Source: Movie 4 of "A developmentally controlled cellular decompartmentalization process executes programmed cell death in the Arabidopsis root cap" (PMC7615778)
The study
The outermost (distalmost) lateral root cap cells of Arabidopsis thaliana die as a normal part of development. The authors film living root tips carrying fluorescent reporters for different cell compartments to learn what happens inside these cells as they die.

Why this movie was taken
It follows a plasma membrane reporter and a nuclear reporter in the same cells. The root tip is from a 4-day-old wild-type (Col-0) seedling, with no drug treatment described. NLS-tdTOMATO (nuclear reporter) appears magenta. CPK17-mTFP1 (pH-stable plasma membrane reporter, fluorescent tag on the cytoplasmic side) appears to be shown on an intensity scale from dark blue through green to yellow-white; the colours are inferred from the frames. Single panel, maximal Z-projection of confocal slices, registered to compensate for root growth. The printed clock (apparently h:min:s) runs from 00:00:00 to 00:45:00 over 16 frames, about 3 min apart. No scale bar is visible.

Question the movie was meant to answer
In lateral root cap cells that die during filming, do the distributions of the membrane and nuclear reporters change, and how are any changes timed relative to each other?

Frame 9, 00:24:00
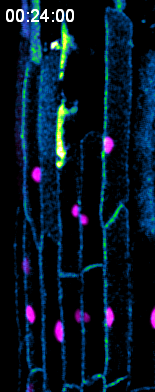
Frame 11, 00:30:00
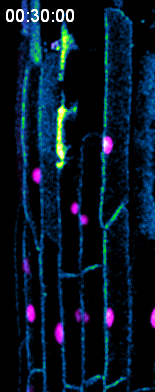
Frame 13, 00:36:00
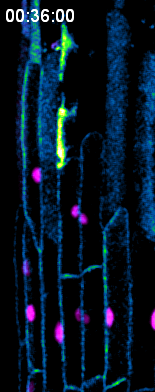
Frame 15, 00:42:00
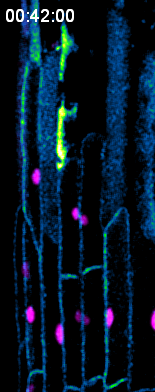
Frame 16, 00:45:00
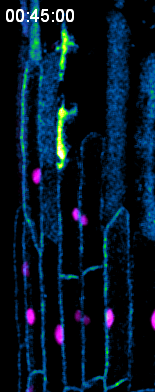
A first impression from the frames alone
Shed CPK17 concentrates on or in the nucleus just before the nucleus is lost. At 00:33:00 the strongest CPK17 in the wide cell coincides with the nucleus and covers its body as well as its rim, and the other two dying cells show overlap too. CPK17-mTFP1 should be too large to diffuse freely through intact nuclear pores. Real entry would therefore report a breached envelope in the inward direction, matching the outward leak of NLS-tdTOMATO. Binding to chromatin or to nuclear and ER membranes is another possibility. Perinuclear cytoplasm collapsed in the projection could look the same.

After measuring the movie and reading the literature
Shed membrane reporter overlaps the dying nucleus
In one clearly filmed dying root cap cell, the shed membrane reporter is brightest over the nucleus in the same frame in which nuclear protein leaks out, but the bright pool is wider than the nucleus, so it could be inside the nucleus, in cytoplasm gathered around it, or both.

The deciding test, unsaturated single slices through the nucleus, cannot be run on this movie, so whether the reporter enters the nucleus stays open. Clean overlap is seen in 1 of 3 dying cells.

As outer root cap cells die, a reporter held on the inner face of the plasma membrane comes loose. In the wide cell, green over the nuclear core goes from 80-124 in frames 8-11 to full saturation in frame 12, then 24 in frame 13. Living nuclei in frame 12 stay at medians of 25-62, so bleed-through is not the cause. The patch covers 94% of the nucleus, but 45% of the patch lies outside it. The first cell lies under an old corpse, and in the flank cell only 40% of the nucleus is covered.

The timing needs correcting. In frame 12 the nuclear reporter is already in the wide cell's cytoplasm: red rises from 0.006 to 6.2 while a living control stays at zero. At three-minute sampling, leak and overlap are simultaneous, as the authors report for shedding and leakage in 26 cells.

Evidence that the interior is filled comes from Fig. 2C, possibly the same cell, whose CPK17-only panel shows a filled spindle. Its legend does not say it is one slice. In Fig. 2B the pool lasts about three frames and becomes lobed, as gathered cytoplasm would. An ER reporter rises weakly over two dying nuclei, and the authors describe ER release into cytosol and nucleoplasm.

Some results go against simple filling. The nuclear patch is the largest saturated one, and its footprint holds 10% of the signal in 7.5% of the bright area, which slight accumulation would also give. In smb-3 there was no build-up, though vacuoles there collapse early. In Movie 3 one dying nucleus lost its green as the red left, and the other could not be told from background.

Inferring a breach from size is weak: the construct is a CPK17 fragment on mTFP1, and its length was not found. Lasting binding is unlikely, as no rim or residue remains in frame 13.

My reading, for this cell: soluble reporter fills the thick nuclear bulge, probably including the opened nucleus, until the vacuole collapses (about 0.65). The paper's Fig. 2C already displays it. Fig. S2, which also shows CPK17, could not be viewed.

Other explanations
1. Cytoplasm only, collapsed round an excluded nuclear interior: about 0.18. For: projection, blob larger than nucleus, lobed pool in Fig. 2B. Against: no central hole in Fig. 2C; nuclear marker leaking in the same frame.
2. Selective accumulation, by binding chromatin, nuclear envelope or ER membranes: about 0.1. For: largest and brightest site, share above area share. Against: no rim and no nuclear residue in frame 13 (core green 24, ring 23).
3. Entry through intact pores before the breach: about 0.05. For: the construct is a CPK17 fragment on mTFP1-2xFLAG, not the full kinase, so 'too large to diffuse' is unsafe; footprint green rises in frame 11 (mean 104 against 73-94 before). Against: that rise is small and sits on the wall-side membrane. Fragment length was not found.
4. Bleed-through or display artefact: about 0.02 for the wide cell (living nuclei at median 25-62 in the same frame). It is the main concern in the first cell, where an older corpse overlaps.

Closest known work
Nearest: PMC7615778 (source paper; passages and figures opened). Same: same reporter, simultaneous shedding and NE breakdown, and Fig. 2C shows the nuclear-site pool. Different: the pool is not interpreted in the passages read. What is left as new is only the size and shape measurement of that pool in one cell.
PMC10980337 (commentary, opened): same sequence; membrane proteins shed from the cytosolic side; nothing on CPK17 in the nucleus in the passages read.
Not opened, search abstract openings only: PMC7184752, animal apoptosis, raised NE permeability lets cytosolic proteins enter the nucleus, a similar inward flow in another kingdom; PMC3814595, pores restrict inert molecules above about 5 nm; PMC3668125, myristoylated N-terminus of CPK5 gives plasma membrane localization, no cell death.

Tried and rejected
Separating the channels in the merge: impossible where both saturate; red at mid green levels was used for timing and the mTFP1-only panel of Fig. 2C for CPK17.
Pre-shedding rise in frame 11: present but small and on the membrane side.
Movie 3 as a test for soluble mTFP1 entering before NE breakdown: green over the still-red nucleus in frame 13 (median 38) matches other red nuclei in frame 5 (medians 30-67), so it cannot be told from bleed-through or overlying mitochondria. Its other dying nucleus lost its green (core 28 to 1) as the red left, so it gives no support for inward flow.
Movie 8 (smb-3): median green in the dying nucleus 25-33, no build-up; does not discriminate, as the paper finds no clear cytosolic CPK17 phase there.
First and flank cells as clean repeats: rejected.
Not possible: Fig. S2 images, a further movie, single slices.

